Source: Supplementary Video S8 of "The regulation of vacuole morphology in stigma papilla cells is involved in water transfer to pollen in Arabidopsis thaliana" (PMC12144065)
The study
The authors film vacuoles in papilla cells, the elongated cells on the stigma that supply water to pollen, before and after pollination, with chemical treatments and in a mutant, and ask how vacuole shape relates to pollen hydration.

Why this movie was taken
It is one of a wortmannin dose series (1 to 500 µM). Wortmannin inhibits PI3-kinase and was chosen because earlier work showed it affects vacuoles. This is an unpollinated papilla cell of a 35Spro-TTS::GFP plant (Col-0 background) treated with 10 µM wortmannin, then air dried for at least 30 min. Green is GFP targeted to the tonoplast, the vacuole membrane. Single panel, one confocal channel, one medial optical slice; cell tip at the top as in the paper's figures. One frame every 10 s, clock 0 to 590 s. Scale bar 10 µm.

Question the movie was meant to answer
How do the shape and arrangement of the vacuoles behave over about 10 min at this wortmannin dose?

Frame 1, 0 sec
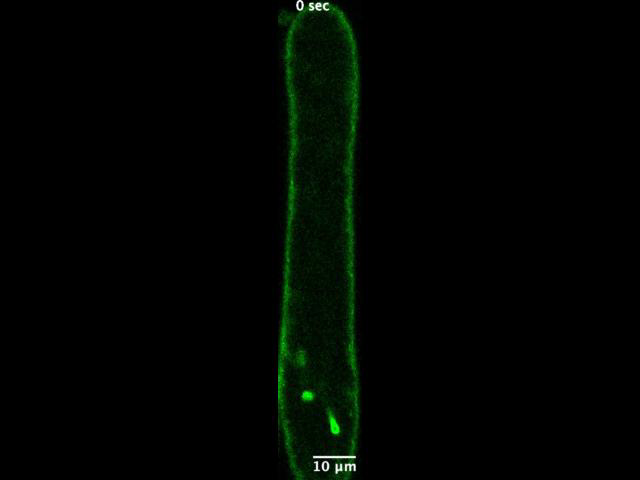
A stigma papilla is a single elongated cell that captures pollen and supplies the water a dry grain needs to germinate. Much of a plant cell's water lies in its vacuole, and the tonoplast around it, marked here by GFP, controls exchange with the cytoplasm. Vacuole shape depends on membrane delivery, fusion and fission, and on actin-driven cytoplasmic strands. Wortmannin blocks PI3-kinase and so depletes PI3P, a lipid that guides traffic to the vacuole; in other Arabidopsis cells this loss can promote vacuole fusion. The movie asks how the vacuoles are arranged, and how far they remodel, at 10 µM without any pollen.

The cell already seems to hold one large vacuole: the tonoplast follows the cell outline from tip to base, and no membrane crosses the dark lumen in this optical slice. The cytoplasm is therefore probably pressed into a thin layer against the wall, too thin to resolve from the tonoplast here. Toward the base, two compact, intensely labelled bodies, one drawn out into a tail, and a fainter one lie inside the outline. They may be folded tonoplast, such as bulbs, or small vacuoles or membrane aggregates. Treatment preceded filming, so this frame cannot show whether wortmannin produced this arrangement.

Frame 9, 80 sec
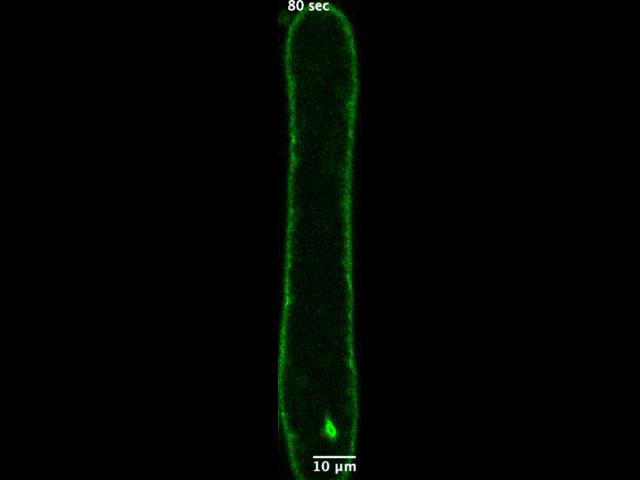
The large vacuole keeps its arrangement while the membrane bodies near the cell base rearrange within half a minute. At 20 s the two bright bodies give way to one continuous, arched membrane about 10 µm long, with haze trailing from it toward the tip where the fainter body lay. By 30 s the arch has drawn into a forked body, by 40 s it is compact with a tail, and a dark core shows at 50 s and is clearest at 70 to 80 s. The arch suggests one curved tonoplast fold that the slice had cut twice, although two bodies joining between frames would look the same.

A labelled rim around a dark core argues against a solid aggregate. It fits a tonoplast bulb, which in other Arabidopsis cells is made of layered membrane continuous with the main tonoplast and so shines brighter than it [PMC4411111]; a small vacuole remains possible. Actin-driven cytoplasmic movement could shift it this fast, as could drift in the lumen. No new membrane divides the main lumen, so wortmannin has not stopped local membrane movement, and the vacuole shows no sign of fragmenting.

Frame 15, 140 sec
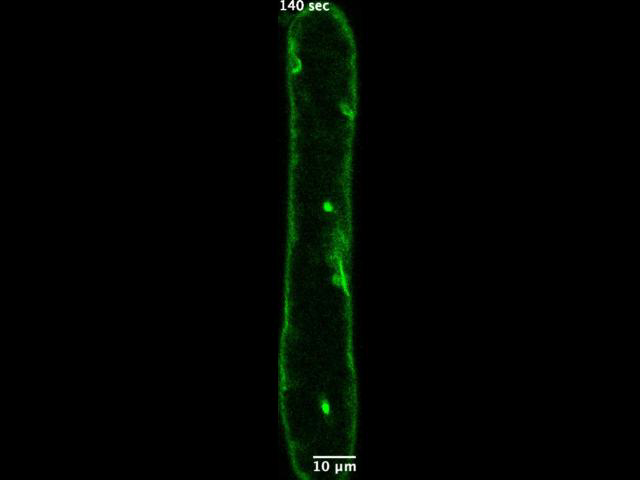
The single large vacuole persists, but its tonoplast is becoming more folded at several places along the cell. Near the tip one flank folds inward from 90 s, and from about 100 s membrane on the same flank thickens and lifts inward at mid-cell; by 140 s it forms a sharp line there with a small rounded body beside it and a hazier patch, probably tonoplast cut obliquely. Cytoplasm or organelles streaming beneath could push it inward. At 140 s the opposite flank near the tip carries an inward loop.

The basal body alternates between a tailed ring (100, 120 and 130 s) and a solid profile (110 s), then becomes compact, slightly nearer the tip. This suggests one hollow, necked structure turning through the slice, such as a bulb or the end of a cytoplasmic strand, rather than repeated fusion and fission. A bright mid-lumen spot at 140 s may be another strand or bulb entering the plane. No membrane partitions the lumen, so the tonoplast remains mobile at this dose without visible fragmentation.

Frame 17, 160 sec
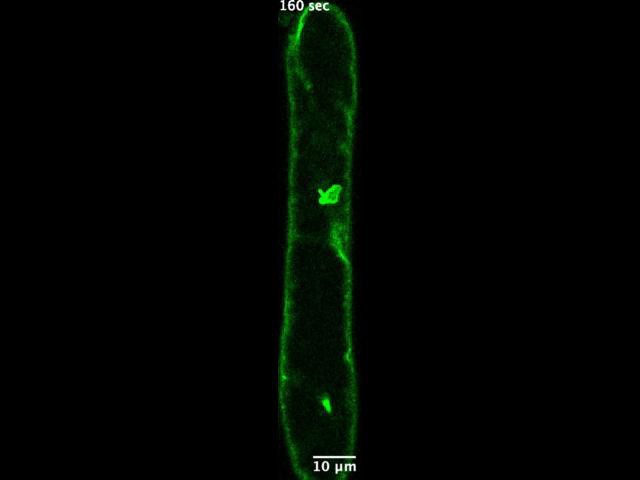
The tonoplast is folding into the lumen more extensively, most strongly at mid-cell. The bright spot there opens by 150 s into a thick-walled ring about 4 to 5 µm across, next to the end of the flank fold. By 160 s it lies nearer the tip as an angular, lobed profile with a dark interior and a short projection. Such rapid growth is more likely a hollow, crumpled membrane structure moving or turning through the slice than new membrane synthesis. The ring and fold may be one continuous sheet; their separation at 160 s need not be fission.

Near the tip, the inward loop gives way to a long membrane line reaching obliquely into the lumen at 150 s, then a shorter one ending in a faint spot. Streaming in a cytoplasmic strand or sheet could drive this.

At 160 s a very faint line crosses the lumen beside the mid-cell fold, perhaps a thin strand or grazed sheet; one frame cannot establish a partition. The basal body barely changes, so remodelling is local.

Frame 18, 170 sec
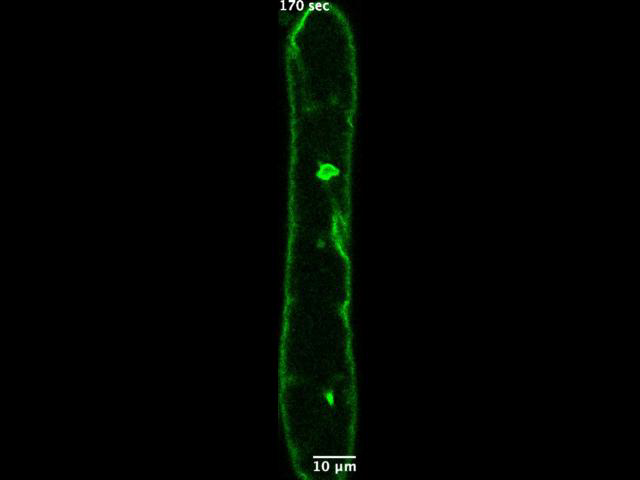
The mid-cell membrane body is travelling through the vacuole as well as changing shape. It shifts about 5 to 6 µm toward the tip in 10 s, loses its projection and becomes a more compact, thick-rimmed profile with a dimmer interior. That is probably further than passive diffusion would carry so large a body, so streaming along an attached strand, or flow in the lumen, is likelier; its changed outline could be folding or rotation. No sharp membrane joins it to the flank in this slice, though an out-of-plane neck remains possible.

The flank fold now opens into two membrane lines around a narrow, dim gap, with a faint extension pointing toward the body. This probably encloses a pocket of cytoplasm, perhaps holding an organelle.

The faint line crossing the lumen at 160 s is gone, leaving only a weak spot nearby, which argues for a transient strand or grazed sheet over a stable partition. Near the tip, the inward line gives way to faint patches. The basal body barely moves, so one vacuole still dominates.

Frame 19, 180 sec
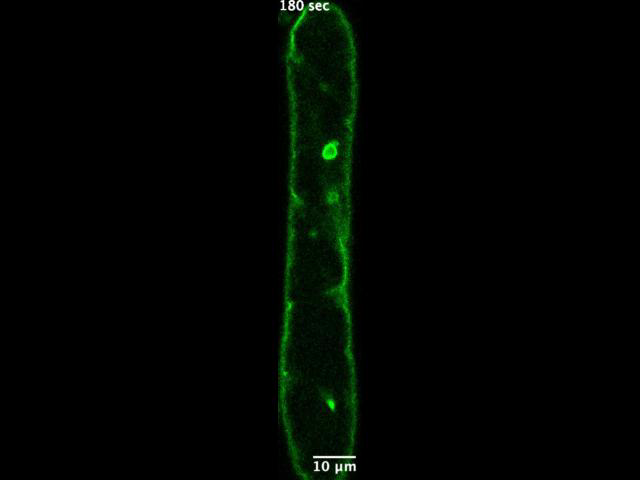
The mid-cell membrane body keeps travelling toward the tip and rounds up. It covers roughly another 5 µm in 10 s while its lobed outline becomes a smooth, thick-rimmed ring about 3.5 µm across, with one small knob on its tipward side. A second similar step in the same direction favours directed transport, probably actomyosin streaming along a strand, over random drift. The rounding suggests a hollow tonoplast bulb or small vacuole relaxing toward a sphere, though it could be the same crumpled body turned in the slice; the knob may be a neck or tether.

A fainter round profile now trails it, where the flank fold's extension pointed at 170 s. It may have come from that fold, which has become hazy, or entered from another plane.

Nearer the base on that flank, the tonoplast draws inward into a pointed wedge, with a smaller one on the opposite flank at mid-cell. These are probably the roots of cytoplasmic strands. Neither crosses the lumen, so the main vacuole remains undivided here.

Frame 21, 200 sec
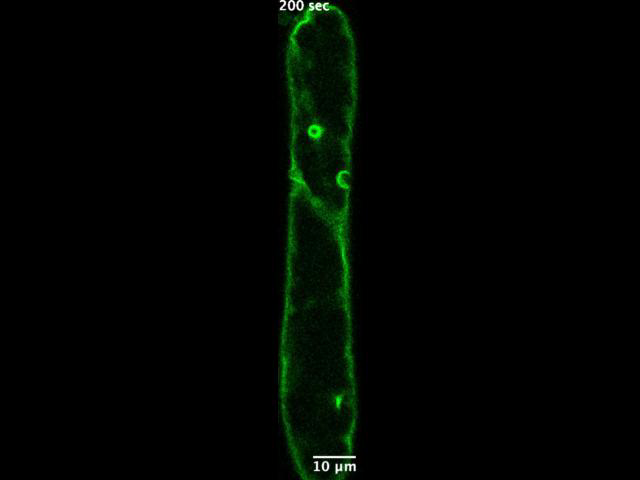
A cytoplasmic strand or sheet now appears to span the vacuole at mid-cell. By 190 s a faint oblique band links the smaller wedge from 180 s to the old fold on the opposite flank; by 200 s it is stronger, broad at both roots, with a small round body along it, perhaps an organelle or cytoplasm in transit. It probably formed by strand extension or slid into the plane. One slice cannot show whether it fully divides the lumen, so the vacuole may remain continuous around it. The larger wedge nearer the base has flattened.

Two membrane bodies lie tipward of the band. At 190 s a large knobbed one rests near the flank beside a smaller, tailed one; at 200 s they are probably the thin-rimmed profile opening toward the flank tonoplast and the thick-rimmed ring in mid-lumen. The opening fits a bulb or invagination attached to the tonoplast. Their identities are uncertain across 10 s gaps. The knobbed body could be the 180 s ring carried back toward the base, or the profile that trailed it, now about 6 µm nearer the tip and better in focus. The second reading matches the earlier tipward steps, so transport direction is not settled here. The basal body barely changes.

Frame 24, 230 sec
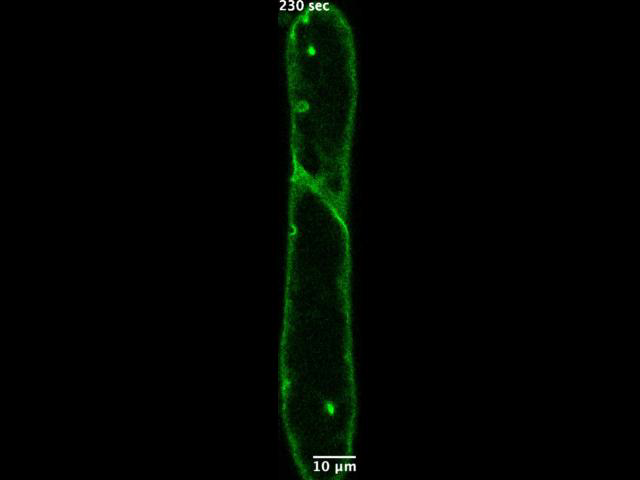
The transvacuolar band at mid-cell persists and becomes better defined. It is broad and hazy at 210 s, narrower at 220 s, and by 230 s has a sharp line along much of its baseward edge with diffuse label on its tipward side. Its span across a medial slice for about 40 s favours a sloping cytoplasmic sheet, or a thick strand, bounded by tonoplast. It could separate two vacuolar compartments, but the lumen may still connect above or below this plane.

The open bulb on the flank becomes a shallower arc, shifts toward the base and is gone by 230 s, so it probably flattened into the peripheral tonoplast or left the slice. The ring moves about 5 µm tipward and toward the opposite flank by 210 s, then slows, dims and ends against the tonoplast there. This suggests tethering or docking; fusion is not shown.

A bright body near the tip and a small flank loop just baseward of the sheet appear at 230 s, while the basal body only changes shape. The tonoplast remains highly mobile at this dose.

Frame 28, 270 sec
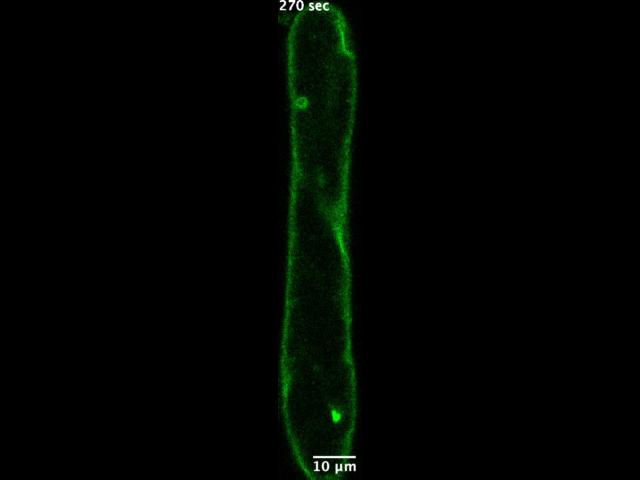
The cytoplasmic sheet or strand across mid-cell comes apart in this slice, restoring one open lumen from tip to base. Its span thins at 240 s, is a faint thread by 250 s and is broken by 260 s. One root then flattens into the peripheral tonoplast while the other remains a hazy wedge with a sharp membrane line. This argues against a stable partition. The cytoplasm probably drained back to the flanks as the strand thinned, but a faint mid-lumen patch at 270 s means part of the sheet may simply have slid out of plane.

The ring stays beside its flank, wandering only about 2 to 3 µm tipward and back, which supports tethering; it keeps its rim, with no sign of merging. The bright tip body and small flank loop disappear, probably out of plane. Near the tip, the flank opposite the ring thickens from 250 s into a sharp stepped fold, probably a new cytoplasmic pocket. The basal body briefly becomes V-shaped, consistent with a folded sheet turning.

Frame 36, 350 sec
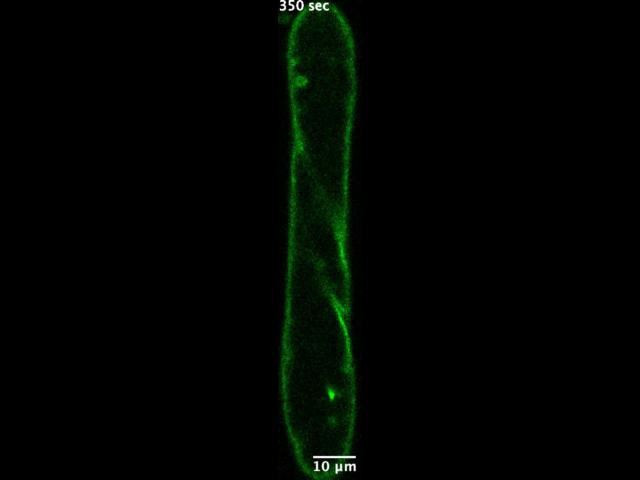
Cytoplasmic sheets or strands are re-forming across mid-cell, with the large vacuole folding around them. By 290 s the wedge left at 270 s has lifted from its flank into a sharp membrane line, a faint oblique band links it to the opposite flank, and a second, roughly parallel band lies baseward. The first weakens at 320 to 340 s; by 350 s both are visible, the baseward one with a sharp tonoplast line at its root. Since the first band returns to the same wedge so soon, the sheet probably slid through the slice rather than draining away, as I suggested before. Both bands are too faint to show sealed compartments.

Near the tip, the stepped fold and a small wedge opposite it at 310 s have flattened by 340 s, so pockets there are short-lived. At 330 s the ring beside the flank appears as a hook open toward the flank, then closes again by 340 s. This fits an attached bulb whose mouth faces the peripheral cytoplasm, rather than a free vesicle. It and the basal body both shift about 5 µm tipward while material outside the cell tip stays fixed, so they move within the cell. The basal body narrows to a spindle, consistent with a folded sheet seen edge-on.

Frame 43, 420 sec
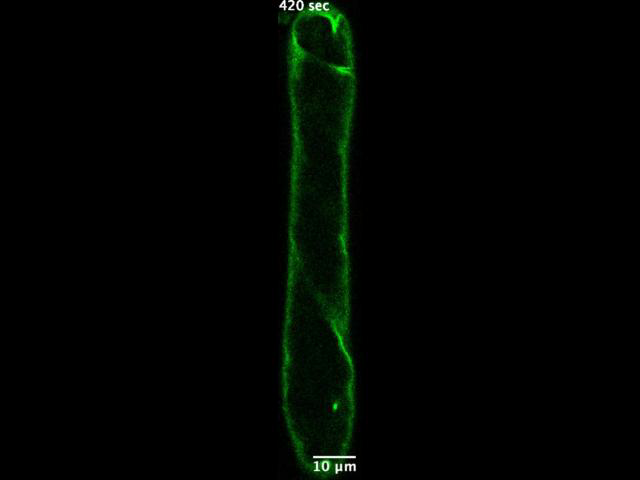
The tonoplast is now remodelling fastest at the cell tip, where a cytoplasmic sheet or strand appears to cross the vacuole. By 390 s membrane folds inward at two places on one flank, and by 410 s folds on both flanks curve around a rounded tip lumen. At 420 s an oblique line, faint in the middle and sharp at one root, spans the cell, while a V-shaped fold dips in from the apex. Cytoplasm probably gathered behind these folds and streamed across. This could be a tip compartment, but one frame of one slice cannot show that it is sealed.

The ring beside the flank shifts about 5 µm baseward and broadens into the peripheral membrane at 370 s. It is again a hook open to the flank at 380 s, a shallow bump at 390 s and gone by 400 s. This stepwise flattening favours an attached bulb unfolding into the flank tonoplast over fusion of a free vesicle or simple loss from the plane.

At mid-cell the tipward band fades, while the baseward one keeps its sharp root. The basal body shrinks to a spot, probably leaving the plane.

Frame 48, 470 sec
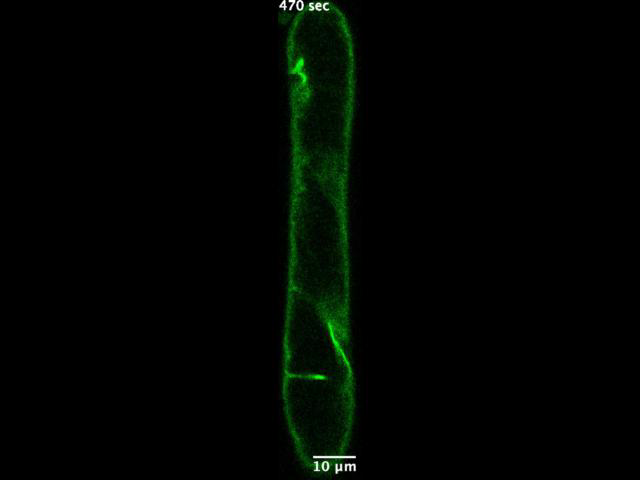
The tip vacuole region is briefly walled off, then the partition is lost from this slice within 10 s. From 430 to 450 s the sheet there strengthens into a continuous, intense membrane from flank to flank around a rounded tip lumen. Its intensity fits two tonoplasts pressed together with little cytoplasm between them, so this is the movie's best case for a separate compartment. By 460 s it is gone, leaving a crumpled fold at one flank. The septum may have opened and recoiled, as in vacuole fusion, or slid out of plane; a smaller fold was already there at 440 s, so the crumple need not be its remnant.

At mid-cell two oblique sheets both span the lumen at 450 s, fade at 460 s and faintly return by 470 s, so they are probably swaying through the slice.

Near the base, a straight membrane about 9 µm long reaches inward from one flank at 470 s, ending close to where the basal spot lay. That favours a taut strand or sheet edge cut by the slice over the free bulb or small vacuole I considered earlier.

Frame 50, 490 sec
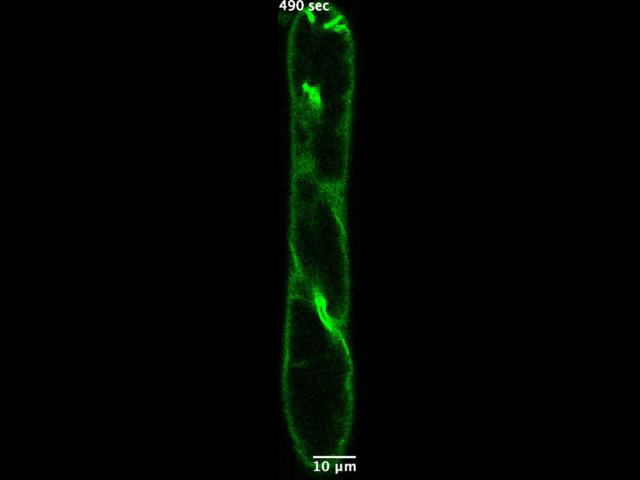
The cell is gathering tonoplast into dense folds at several sites while cytoplasm again bridges the vacuole at mid-cell. The crumpled fold near the tip knots up and trails a tail along its flank at 480 s. By 490 s it has moved about 6 to 7 µm baseward since 470 s and lies inside the lumen, with only hazy label between it and the flank. It is probably still anchored through that haze, a grazed sheet carried by streaming, rather than a free body. Short, intense folds also appear at the apex, from either local pleating or membrane entering the slice.

At mid-cell both sheets strengthen. The baseward one's sharp root becomes a thick, doubled membrane with a narrow dark gap, which fits two tonoplasts flanking a thin cytoplasmic layer, though a folded sheet is possible. A wedge and faint line from the opposite flank nearly meet it, so a partition is possible but unproven.

The straight basal membrane shortens and fades, either retracting or leaving the plane, so it too is short-lived in this slice.

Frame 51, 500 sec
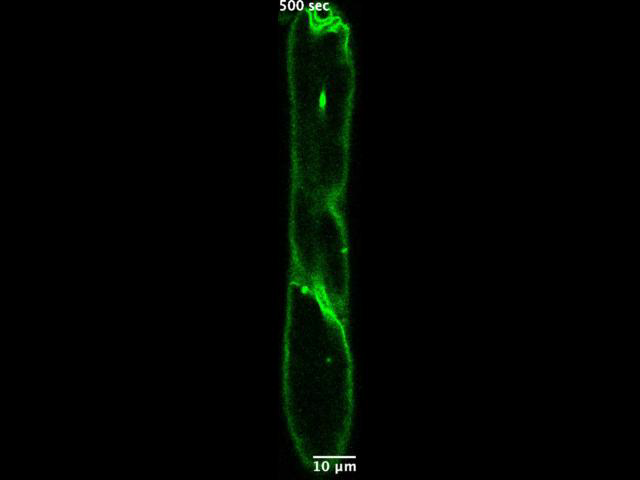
The tonoplast is pleating strongly at the apex while the baseward mid-cell sheet comes close to closing off the lower vacuole. At the tip, the short folds of 490 s have become a winding, layered membrane that continues down one flank, probably slack tonoplast pushed inward by cytoplasm gathering there, although a pleated sheet could also have entered the slice.

At mid-cell, the doubled membrane splays toward the tip, widening the probable cytoplasmic layer between its two faces. A sharp membrane now reaches in from the opposite flank, and a round body about 1.5 µm across sits in the remaining gap, perhaps a small bulb or a strand seen end-on. The boundary is nearly continuous, but a seal is still unproven. The tipward sheet fades to a wedge on one flank.

The knotted fold becomes a narrow spindle in mid-lumen, and the haze linking it to its flank is gone. That weakens my anchoring argument; its tapered ends could instead fit a lengthwise strand or a fold seen edge-on.

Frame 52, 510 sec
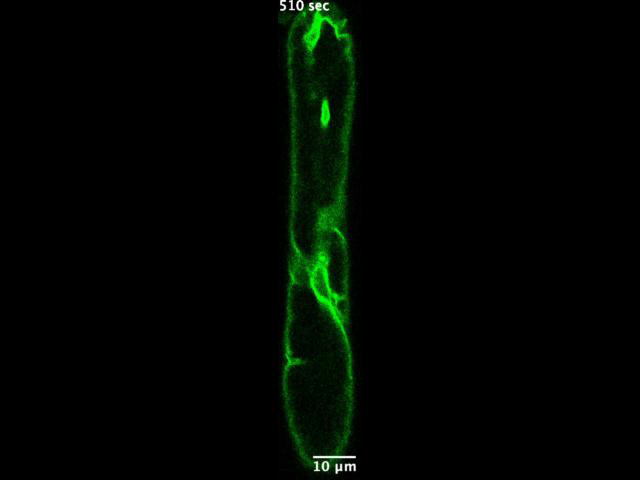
Cytoplasm appears to be swelling the baseward mid-cell sheet. Its two tonoplast faces, only splayed at 500 s, now bow apart into a nearly closed loop about 4 µm wide and 9 µm long. The loop's interior is dim but brighter than the main lumen, which suggests cytoplasm, perhaps with an organelle passing through; a bulb or small vacuole is also possible. A smaller loop adjoins it on the flank side, and a round body sits at its tipward end, possibly the one from the gap at 500 s.

Toward the opposite flank, haze replaces the sharp membrane, probably because the sheet now slopes through the slice. This leaves the lower vacuole no more clearly sealed. Tipward, an arc of tonoplast curves around a small dark pocket beside the first flank, hinting at a side lobe.

The apical pleats gather into a thick fold joined to a jagged line. The spindle thickens and shifts about 3 µm baseward. Lower down, a forked membrane juts inward about 4 µm, probably a new strand root.

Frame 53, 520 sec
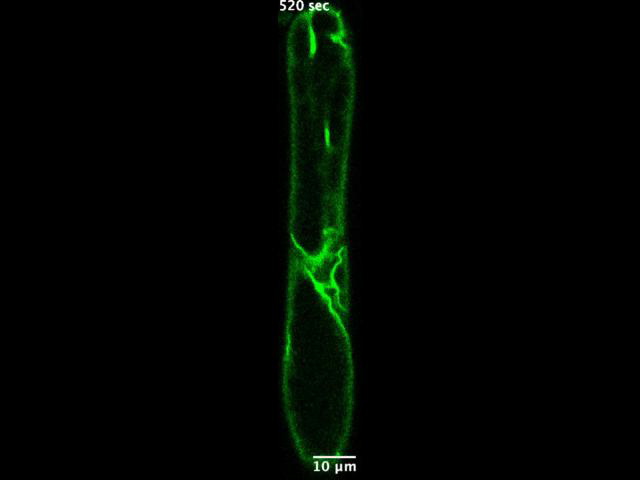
The cytoplasm at mid-cell has spread into a broad bridge, leaving the lower vacuole bounded more completely than at 510 s. The nearly closed loop opens toward the tip. One tonoplast face straightens into a sharp oblique line capping the lower lumen, while the other bends into a wavy, apparently slack membrane up to about 8 µm away. Dim label between them still fits cytoplasm. A short membrane bridge near their base encloses a dark pocket about 3 µm across, possibly a small vacuole or a side lobe of the main one. A second tonoplast boundary slopes in from the opposite flank into a hazy band that bounds the tipward lumen. That haze may hide a connection, so sealing remains unproven.

The forked membrane lower down has flattened into its flank, so it did not develop into a strand here. The apical fold becomes a straight rod and separates from the jagged fold opposite. The spindle thins as it moves about 6 µm baseward, twice its previous step, consistent with continued streaming.

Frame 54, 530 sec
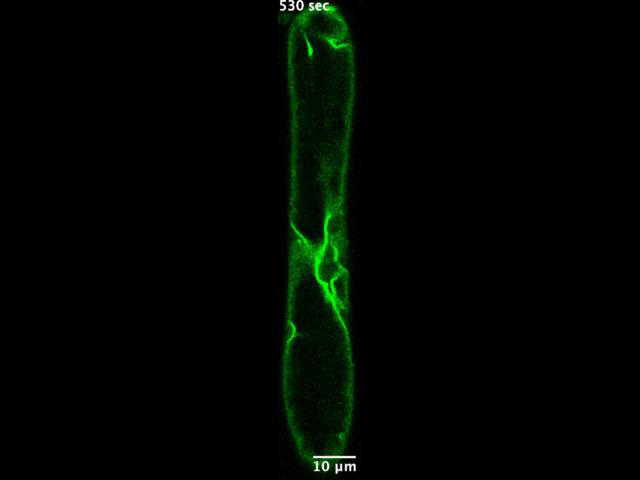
The broad cytoplasmic bridge at mid-cell is drawing together into a narrower, lengthwise fold, showing that the layout of 520 s lasted only seconds in this slice. The sharp oblique face that capped the lower lumen gives way to a bowed, thick membrane that continues toward the tip, with a broken, kinked membrane facing it about 4 µm away. Cytoplasm probably drained or was streamed along the bridge, letting the two tonoplast faces close in, although a tilted sheet sliding through the slice could look similar.

The short membrane bridge is gone, and the pocket it enclosed is now a narrow gap opening into the space above, so a stable small vacuole is less likely. On the opposite side, haze replaces the sharp cap, leaving the separation of the lower lumen uncertain.

Just baseward, that flank's tonoplast buckles inward about 2 µm. The spindle leaves the plane, and the apical rod shortens to a tapered, knobbed piece.

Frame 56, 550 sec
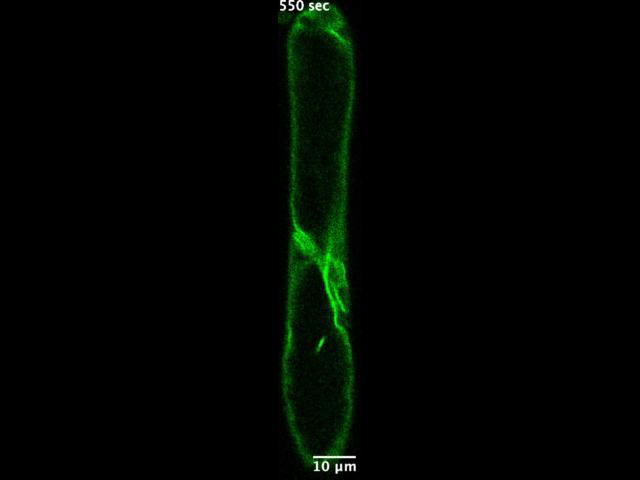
The cytoplasmic bridge at mid-cell draws one face taut and then loosens it. By 540 s a thick, almost straight membrane about 30 µm long runs obliquely from flank to flank and caps the lower lumen. Its thickness fits tonoplasts pressed together, and it is the best mid-cell case so far for two vacuole compartments, though one slice cannot prove a seal. The bridge has not emptied: on one side, finer folds still branch to the flank, and the space between stays brighter than the lumen, so some cytoplasm probably remains. By 550 s the baseward half has separated further around a narrow gap, while the opposite root broadens into a layered patch, probably refilling cytoplasm or pleated tonoplast cut obliquely.

In the lower lumen, the flank buckle flattens and a short rod appears beside it, then moves about 5 µm inward and turns. It may be a fold drawn from that buckle, or a strand crossing the slice.

At the tip, the tapered piece probably becomes a spot about 6 µm nearer the base at 540 s, moving the way the spindle did, then disappears. A fold from one shoulder sets off a small apical lumen, which fills with label by 550 s, from gathered cytoplasm or a grazed sheet.

